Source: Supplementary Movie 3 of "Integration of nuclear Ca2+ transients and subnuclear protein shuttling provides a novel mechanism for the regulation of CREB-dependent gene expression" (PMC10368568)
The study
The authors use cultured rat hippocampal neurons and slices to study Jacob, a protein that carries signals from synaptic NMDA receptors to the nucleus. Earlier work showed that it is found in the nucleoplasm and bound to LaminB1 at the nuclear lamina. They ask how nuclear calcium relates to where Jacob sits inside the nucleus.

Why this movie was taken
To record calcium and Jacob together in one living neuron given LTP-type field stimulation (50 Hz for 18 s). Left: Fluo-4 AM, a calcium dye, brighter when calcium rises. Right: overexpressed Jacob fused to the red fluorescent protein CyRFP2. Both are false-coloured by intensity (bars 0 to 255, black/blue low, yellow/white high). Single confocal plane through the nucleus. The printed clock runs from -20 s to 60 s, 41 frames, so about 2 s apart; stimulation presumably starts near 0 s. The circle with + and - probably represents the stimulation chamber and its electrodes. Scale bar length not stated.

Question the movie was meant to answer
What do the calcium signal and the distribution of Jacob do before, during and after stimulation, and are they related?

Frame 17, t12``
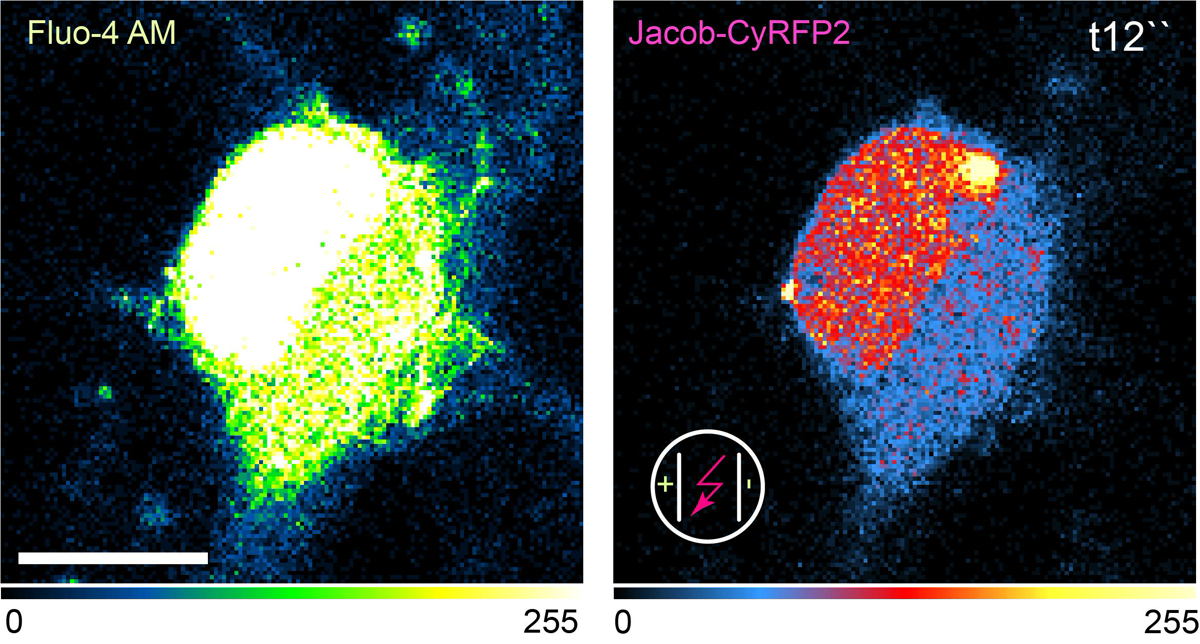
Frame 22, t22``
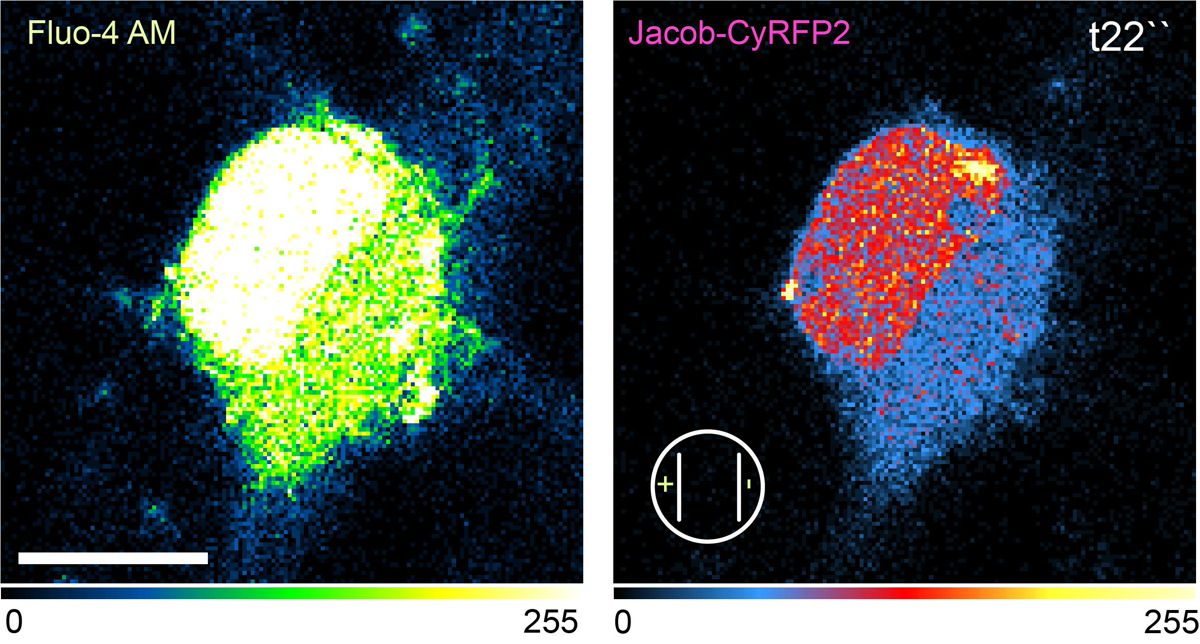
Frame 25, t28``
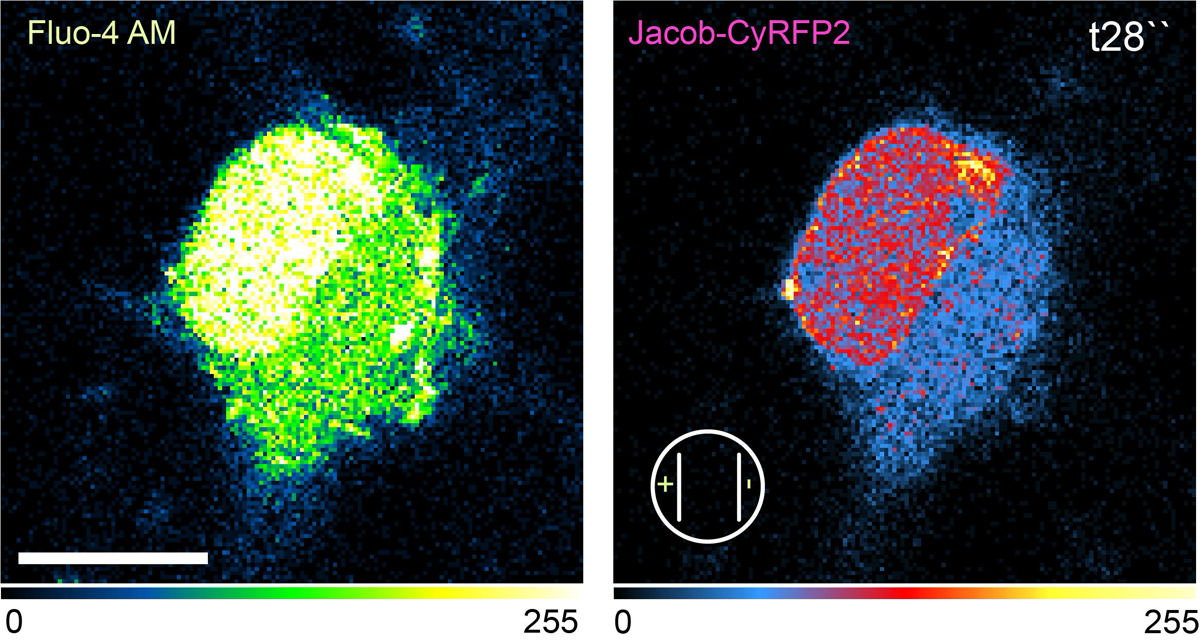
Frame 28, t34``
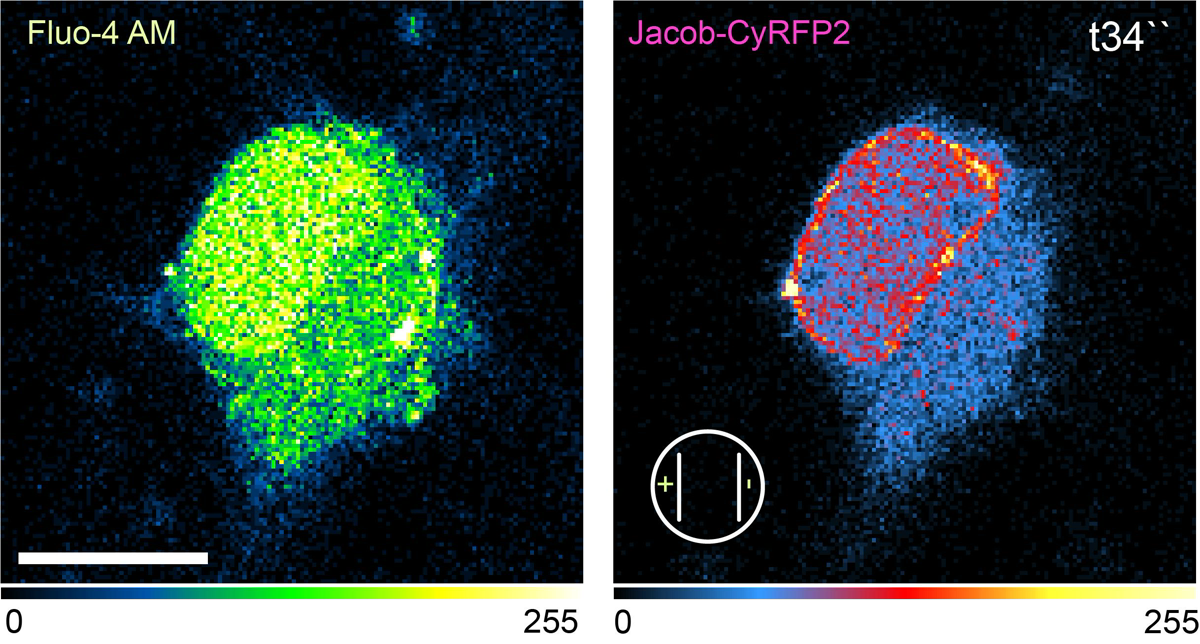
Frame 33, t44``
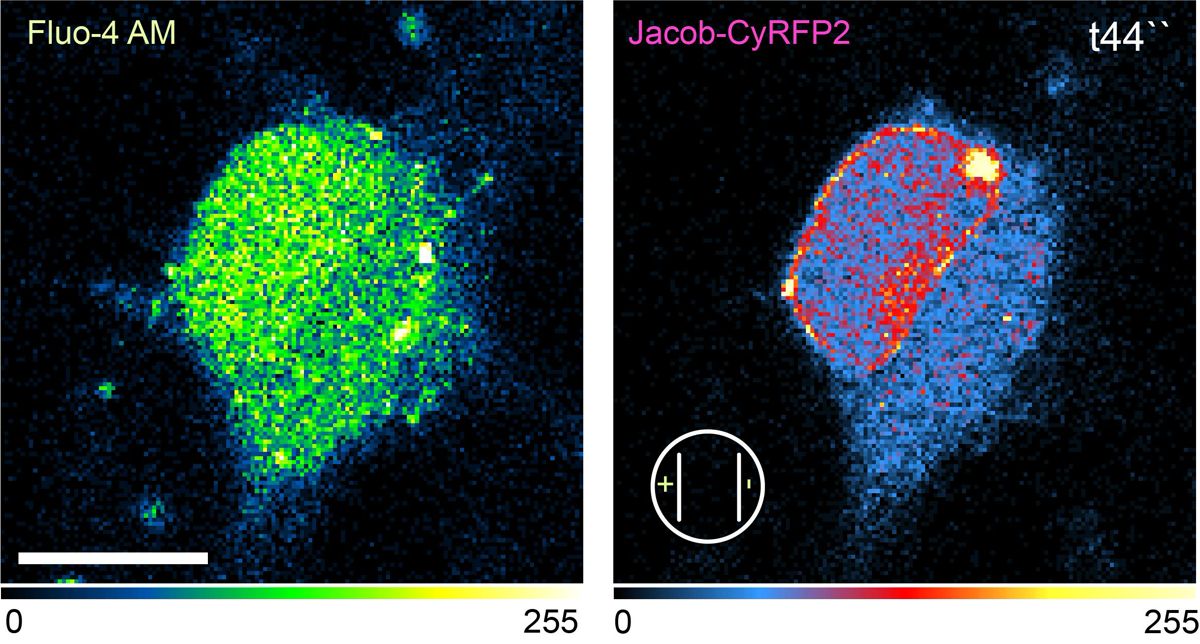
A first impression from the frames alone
Lamina binding returns as a broken line while nuclear calcium is still far above rest. Seen: around 28 s Jacob reappears as an interrupted line, then closes into a nearly continuous rim by 34 s, when Fluo-4 in the nucleus is still clearly raised. The return begins before outside objects come back into focus at about 36 s. Inference: rebinding is graded, or needs calcium only to fall below some level well above rest. The patchiness may mean that some lamina sites recapture Jacob earlier than others. Noise and oblique slicing could also produce gaps.

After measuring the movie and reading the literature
Jacob rejoins nuclear rim before calcium settles
In the one neuron that could be tested, Jacob began returning to the edge of the nucleus while the nuclear calcium dye was still at least about three times its resting brightness; the visible gaps in the returning line were not shown to be more than noise.

The missing tests come first. Nothing here calibrates calcium, labels LaminB1, holds focus or adds a second cell with a calcium dye. The result is therefore a time course from 1 of 1 neuron, not a mechanism.

Jacob sits at the nuclear lamina at rest, leaves when nuclear calcium surges and later returns. The return is early in this cell. The rim/inner ratio is 1.96 at rest and 0.92 during stimulation, passes a 3 SD limit at 26 s under four of four rim definitions, and reaches 1.16 at 28 s and 1.40 at 34 s. Fluo-4 is then at least 3.5 and 2.6 times rest. Most of the visible change is nucleoplasmic Jacob falling from 1.68 to 1.28 of rest; the rim itself gains about 10%.

Focus or shape changes, but outside objects and the aggregate recover only from 36 s, after the rim has started. Green leak into red is bounded at about 0.066 from the cytoplasm, and correction slightly strengthens the return. Neither explains the onset. Focus may well shape what follows 36 s.

The broken line is visible but weakly supported as biology. Rim points above interior noise rise from 0.20 to 0.95 between 26 and 36 s. Differences between segments are near, but under, the significance limit (p = 0.08), and small offsets could be missed. In Movie 2, eight events in one cell show refill of 39, 73 and 87% at 2, 4 and 6 s, with no repeatable pattern.

Graded release and rebinding is my preferred account at about 0.55. It fits the tight relation with Fluo-4 from 28 to 36 s (r = -0.95) and the paper's graded nucleoplasm plots. Against it, the relation nearly flattens after 36 s while Fluo-4 keeps falling, and recovery stays incomplete. FRAP in 15 neurons has a fast start and a slow tail, so plain lag is a serious rival. The level of calcium that permits rebinding cannot be read from this movie.

The source paper already contains most of this: frames at 26 and 36 s (Fig. 4g), partial lamina recovery in six GFP neurons (Fig. 4f), Jacob against calcium (Fig. 4h-i), and a low-calcium docked model (Fig. 6). All figures and the supplementary image were opened. The related papers opened, PMC7802242 and PMC5443517, concern Jacob-LaminB1 binding and stress release of Oct-1. What remains new is one cell's rim-versus-dye time course, a modest addition.

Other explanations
1. Kinetic lag (0.3): rebinding is permitted earlier and simply takes seconds, so the calcium at return is not a threshold. For: FRAP slow tail, Movie 2 recovery over 4-6 s. Against: return lasts about 10 s and does not start until 6-8 s after stimulation ends, when Fluo-4 leaves its plateau. Not separated from grading.
2. Focus or shape change makes the return (0.1): a change is real. The lower-left Fluo-4 object falls from about 60 to 13-16 at 28-34 s, the aggregate from about 1000 to 118 pixels at 34 s; both recover from 36-38 s. The rim starts at 26 s, before that recovery, and a fixed contour gives the same onset. Focus may affect the jump at 36 s, the plateau and the incomplete recovery.
3. Fluo-4 bleed-through (0.05 alone): one 488 nm laser excites both. Upper slope 0.066 from cytoplasm; correction changes 28/34 s from 1.16/1.40 to 1.23/1.49. Leak under clipped green before 28 s is unmeasured. Jacob-GFP without Fluo-4 behaves alike (Fig. 4f, Movie 2).
4. Dye clipping, buffering or nonlinearity overstates or hides true calcium (0.2): clipping is 3-0% at 30-34 s, and clipping itself lowers readings; calibration is missing.
5. Lamina sites recapture at different times (0.15): p = 0.08 and odd/even r = 0.31 are weakly in favour; Movie 2 r = 0.04-0.15 is against fixed sites; small offsets cannot be excluded.
6. Contrast only, no rebinding (0.1): most ratio change is nucleoplasm loss, but a ridge forms and absolute rim rises 10% while cytoplasmic red falls from 57 to 48.

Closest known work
Nearest: PMC10368568, the source (opened). Same: release with calcium, partial lamina recovery (Fig. 4f), graded nucleoplasm-calcium relation (Fig. 2i, 4i), t26 and t36 frames (Fig. 4g). Left as new: only the rim-versus-Fluo-4 time course during return, in 1 cell.
PMC7802242 (opened; passages and a 12,000-character block): Jacob binds LaminB1 directly, rim pool depends on GluN2B and CRM1; its PLA and STED images show the association, but I found no calcium-timed return there.
PMC5443517 (opened at keyword passages): Oct-1 released from lamin B1 by stress via JNK, reversibility suggested from protein levels over hours; a different trigger and timescale.
PMC11549082 (abstract only): calcium-regulated SUN2-INF2 association and nuclear actin; different response.
Four searches gave no calcium threshold for rebinding.

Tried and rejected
- Early and late segments: p = 0.08, odd/even r = 0.31, onset SD 2.0 s against limit 2.1 s; unproven, not excluded.
- Same segments first in Movie 2, 8 events: r = 0.04 and 0.15; not found. The resting pattern itself is detected (return-rest r = 0.95).
- One graded curve for the whole recovery: fails after 36 s, slope falls about sixfold, though focus changes there.
- Focus as cause of the onset: wrong order in time; fixed contour gives the same onset.
- Bleed-through as cause: correction strengthens the return.
- Repeated frames: none found in the red channel.
- Absolute calcium: not computed; Fmax and resting calcium are unknown.
- Earlier draft argued the rim is near equilibrium because FRAP is fast; withdrawn after opening Fig. 1c, which has a slow tail.
- First attempt at the added tests crashed and was rerun.

